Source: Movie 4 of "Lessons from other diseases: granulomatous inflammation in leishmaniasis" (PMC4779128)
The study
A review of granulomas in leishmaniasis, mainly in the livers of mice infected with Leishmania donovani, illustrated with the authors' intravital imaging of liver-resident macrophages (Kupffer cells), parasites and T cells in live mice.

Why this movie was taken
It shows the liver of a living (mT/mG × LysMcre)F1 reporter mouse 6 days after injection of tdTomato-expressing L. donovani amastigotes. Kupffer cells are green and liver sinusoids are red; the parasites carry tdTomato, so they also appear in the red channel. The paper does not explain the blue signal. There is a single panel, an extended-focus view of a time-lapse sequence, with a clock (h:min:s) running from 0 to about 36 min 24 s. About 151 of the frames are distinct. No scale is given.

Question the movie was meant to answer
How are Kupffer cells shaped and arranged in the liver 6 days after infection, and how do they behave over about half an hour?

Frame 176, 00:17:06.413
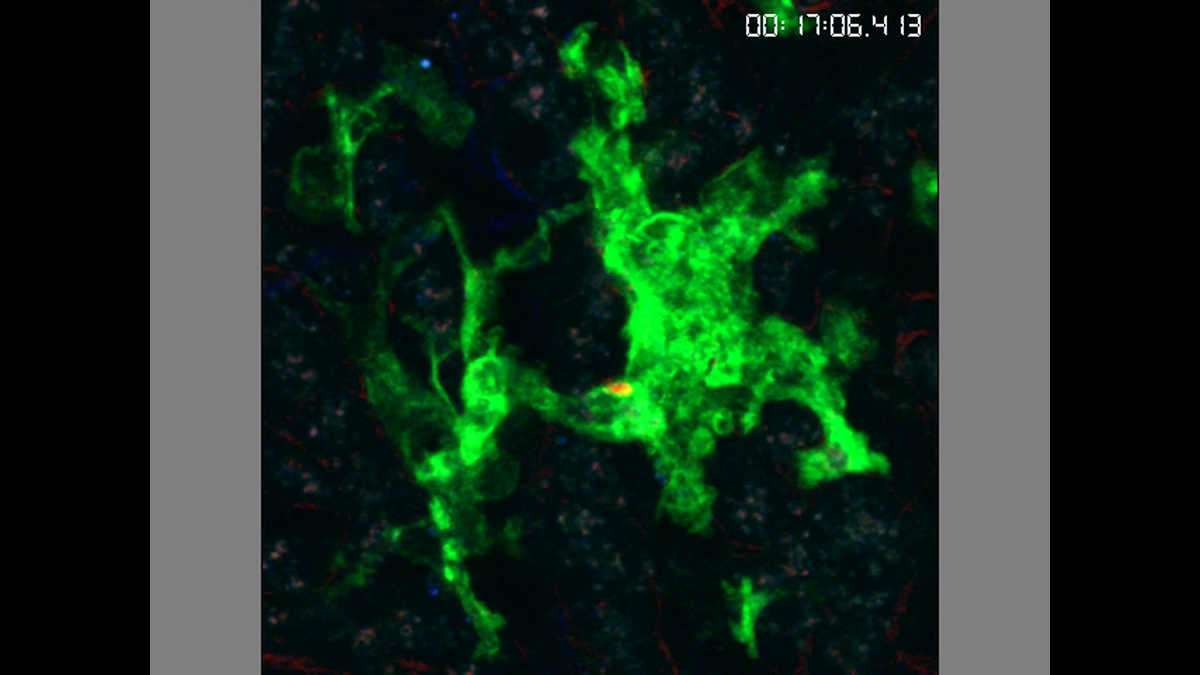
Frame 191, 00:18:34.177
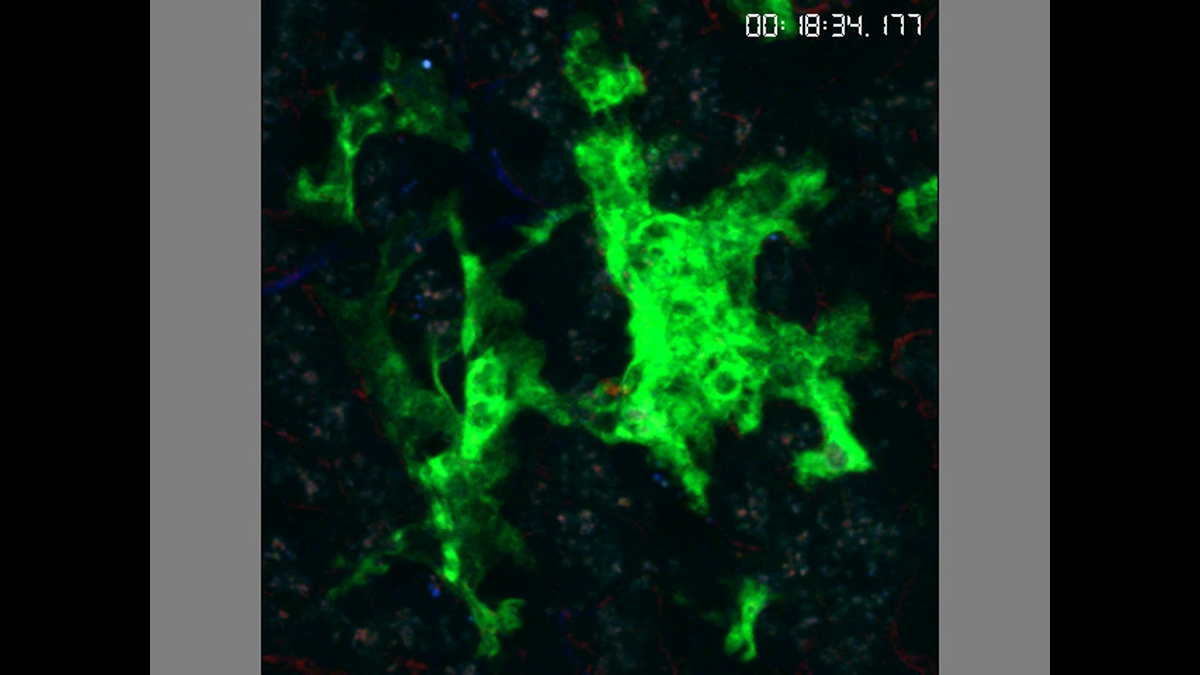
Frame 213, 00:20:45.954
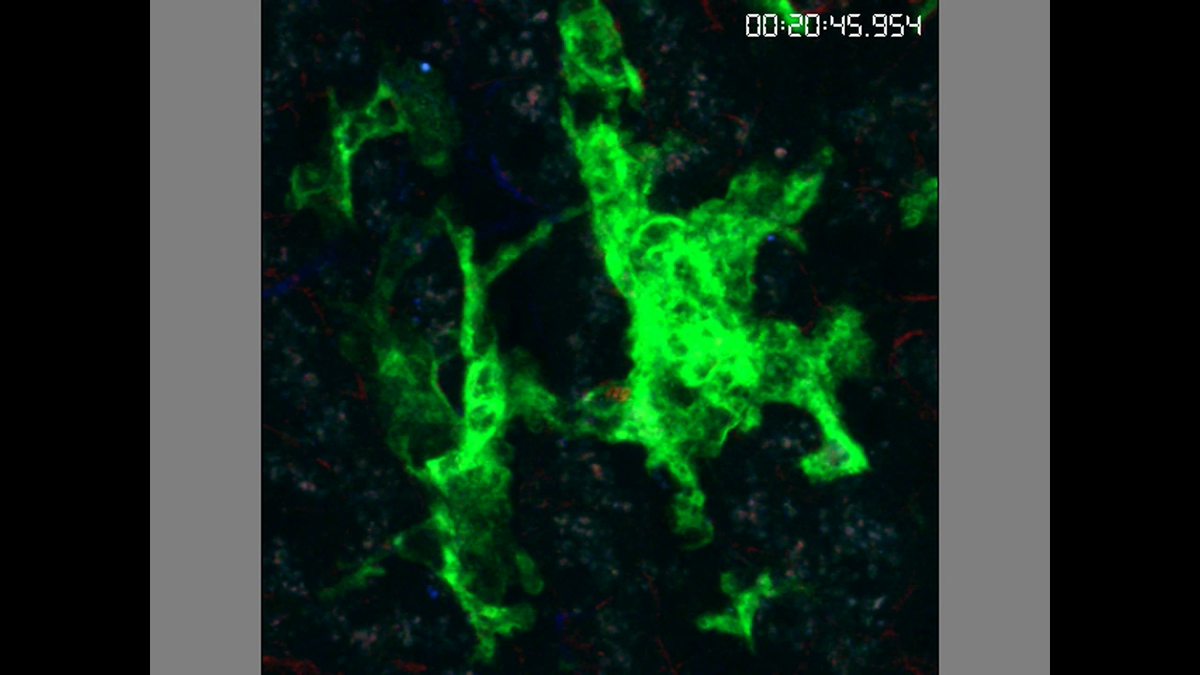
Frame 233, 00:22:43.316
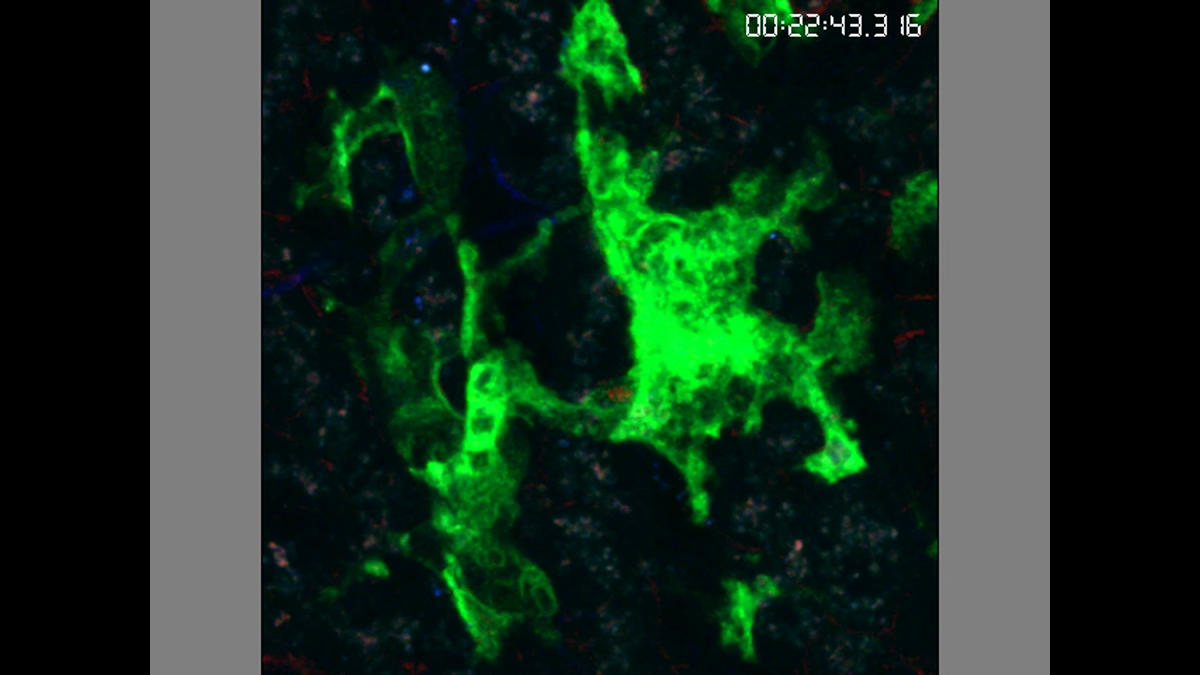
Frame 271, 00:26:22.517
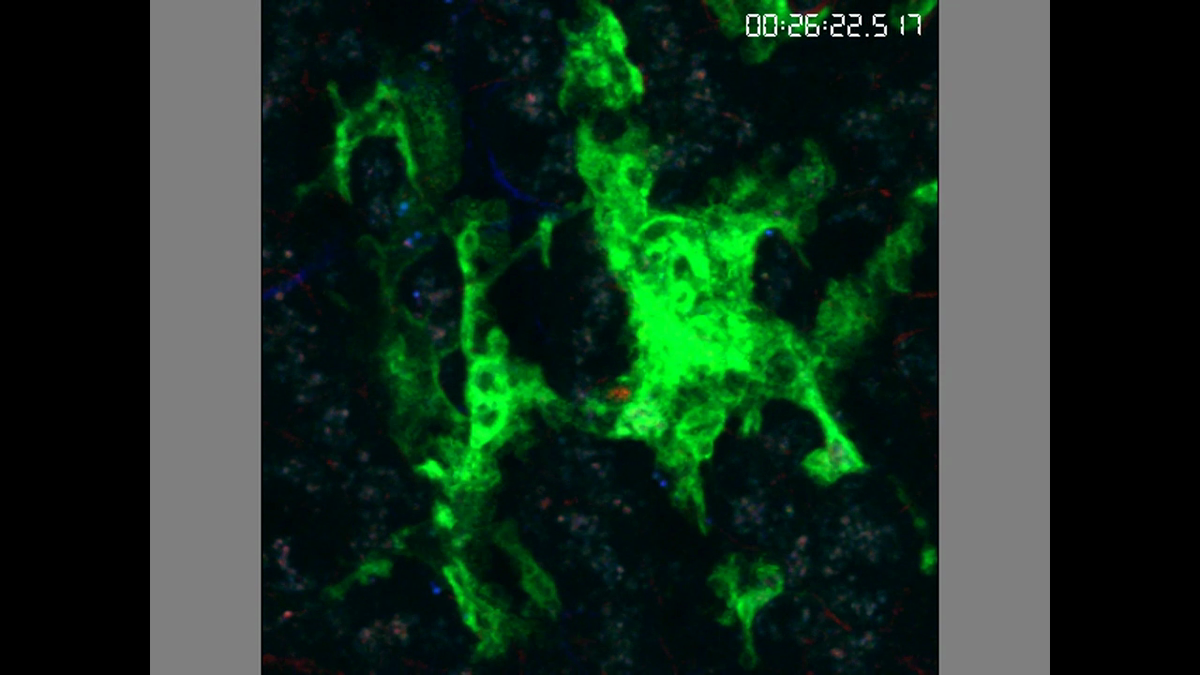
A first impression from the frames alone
Several macrophages extend in sequence after the parasite signal collapses. After about 17 min the elongated neighbour unfolds broad sheets. The farthest macrophage then lengthens a lobe (about 20-23 min), a process joins the outer arm (about 25-26 min), and further cells or processes appear near the upper and lower far margins (about 27-31 min). The notes treat these separately. Inference: they may form one field-wide response, for example to a damage or chemoattractant signal from the infected site. Cumulative light exposure, depth drift or chance clustering could produce the same order.

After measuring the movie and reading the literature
Liver macrophages spread late; common trigger not shown
In one half-hour film of an infected mouse liver, green macrophage-like cells really do spread or move into view, mostly in the second half, but their timing does not show one response set off by the dimming parasite, and slow depth change or light exposure could explain part of it.

What could not be tested comes first: no raw depth stacks, matched-dose uninfected liver or ablation experiment is available, and no other opened movie offers a measured parasite-signal loss. The cause therefore stays open.

Kupffer cells, the macrophages of liver sinusoids, constantly push out and withdraw sheets, and they gather into granulomas in this infection. The first reader proposed that several extend in sequence after the parasite signal collapses near 17 min, perhaps as one response.

The movements are real. In one movie, eight of eleven hand-placed regions gave usable, separate onsets: 14, 17.5, 19.5, 21.5, 25, 26.5, 27 and 28.5 min, some with wide ranges. Sheets, a lobe, a joining strand and arriving cells are visible. Green area rises from about 88,100 to 107,400 pixels. Some arrivals may be monocytes, which are also green.

A single trigger is not supported. Onset has no significant relation to distance (r=0.24, p=0.28, n=8; 0.62, p=0.08 without the top cell), and the whole-field hinge is 21-26 min. The top cell may start before the event. The rim and the upper-left cell's left lobe had earlier peaks. The collapse is partial: red later flickers back, so parasite death is not shown.

Several measurements point the other way. Persistent new coverage rises from 275-409 to 985-2108 pixels per 2 min between 12-16 and 16-20 min; 10 of 14 patches grow toward the site, as attraction would predict, although edge entries bias this. The upper-left cell's left lobe peaks at 17-20 min, and core area peaks near 17 min. Seven of eight onsets follow the loss, nominal p=0.04 after choosing regions by eye. I put a common response at about 12%.

Imaging may add to the late rise. Registered granule pattern falls steadily to 0.24, background rises and red sinusoids fade. This fits depth change, granule motion or light effects; a projection cannot separate them. None readily explains the abrupt neighbour sheet (1 cell), which opens within about a minute of the red falling.

Of two other day-6 movies, none shows a late area rise, but both end too early to refute one.

The source text and Fig. 1d describe lamellipodia, migration and fusion, not this sequence. The same group already reported activation of uninfected as well as infected Kupffer cells after injection. What remains new is a timing coincidence in one movie, with a local neighbour response at about 12%.

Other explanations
1. One field-wide response or attraction from the parasite site (about 12%). For: new coverage steps up at 16-20 min; 10 of 14 patches grow inward, as attraction would predict; the far cell's left lobe and the neighbour sheet rise together; 7 of 8 onsets follow. Against: no significant distance order, onsets spread over more than 10 min, the left lobe and rim had earlier peaks, hinge 21-26 min, possible earlier start of the top cell, inward bias expected for edge entries.

2. Response of the adjacent neighbour only (about 12%). For: its sheet opens sharply at 18.3-19 min, right after the red falls. Against: 1 cell, 1 movie; coincidence not excluded.

3. Cumulative light exposure as main cause (about 12%). For: red sinusoids fade 78 to 2.5. Against: Movie 5 also bleaches (24.1 to 6.7) with flat area, but doses are unknown and it ends near the time of Movie 4's main rise.

4. Depth change alone (about 4%). For: steady loss of granule pattern. Against: no break at 17 min in adjacent-block correlation (0.83-0.87), while some changes are abrupt and the sheet partly folds back (31% to 19%).

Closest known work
Nearest, opened in passages: PMC4180915, same group and reporter mouse. Same: Kupffer cells extend and retract lamellipodia; infected and uninfected ones are rapidly activated after live amastigotes (shape factor), possibly by signals acting in trans. Differs: within 2 h of injection, no parasite-signal loss, and no detectable change in volume or surface area. What would be left as new is only the timing of spreading relative to signal loss at day 6, which rests on one movie.

PMC2837408 (opened in passages): granuloma-core Kupffer cells inferred to have migrated from nearby sinusoids; not this half-hour sequence.
PMC11961706 (opened in passages): Kupffer-cell redistribution in L. infantum granulomas, later stages.
PMC7527534 (opened in passages): review; migration into granulomas implied.
PMC8648768 (not opened; search hit): only lists Uderhardt 2019 on macrophage cloaking of microlesions, a lead. PMC2390753 (BCG) could not be opened.

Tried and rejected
- Single 17-min change point: whole-field hinge is 21-26 min, but persistent new coverage does step up at 16-20 min, so this is weakened, not excluded.
- Outward wave: 4 of 14 patches grow outward; distance order not significant.
- Unregistered granule correlation replaced by registered.
- Lateral drift: about 8 px in a 675 px field, too small.
- Splices: regular 2-3 file repeats only.
- Right margin also rose at 2-3 min, transiently.
- Tile comparison with Movies 5 and 6 is weak: scale, sampling and duration differ.
- Correction to my first draft: inward patches are 10 of 14, not 9.

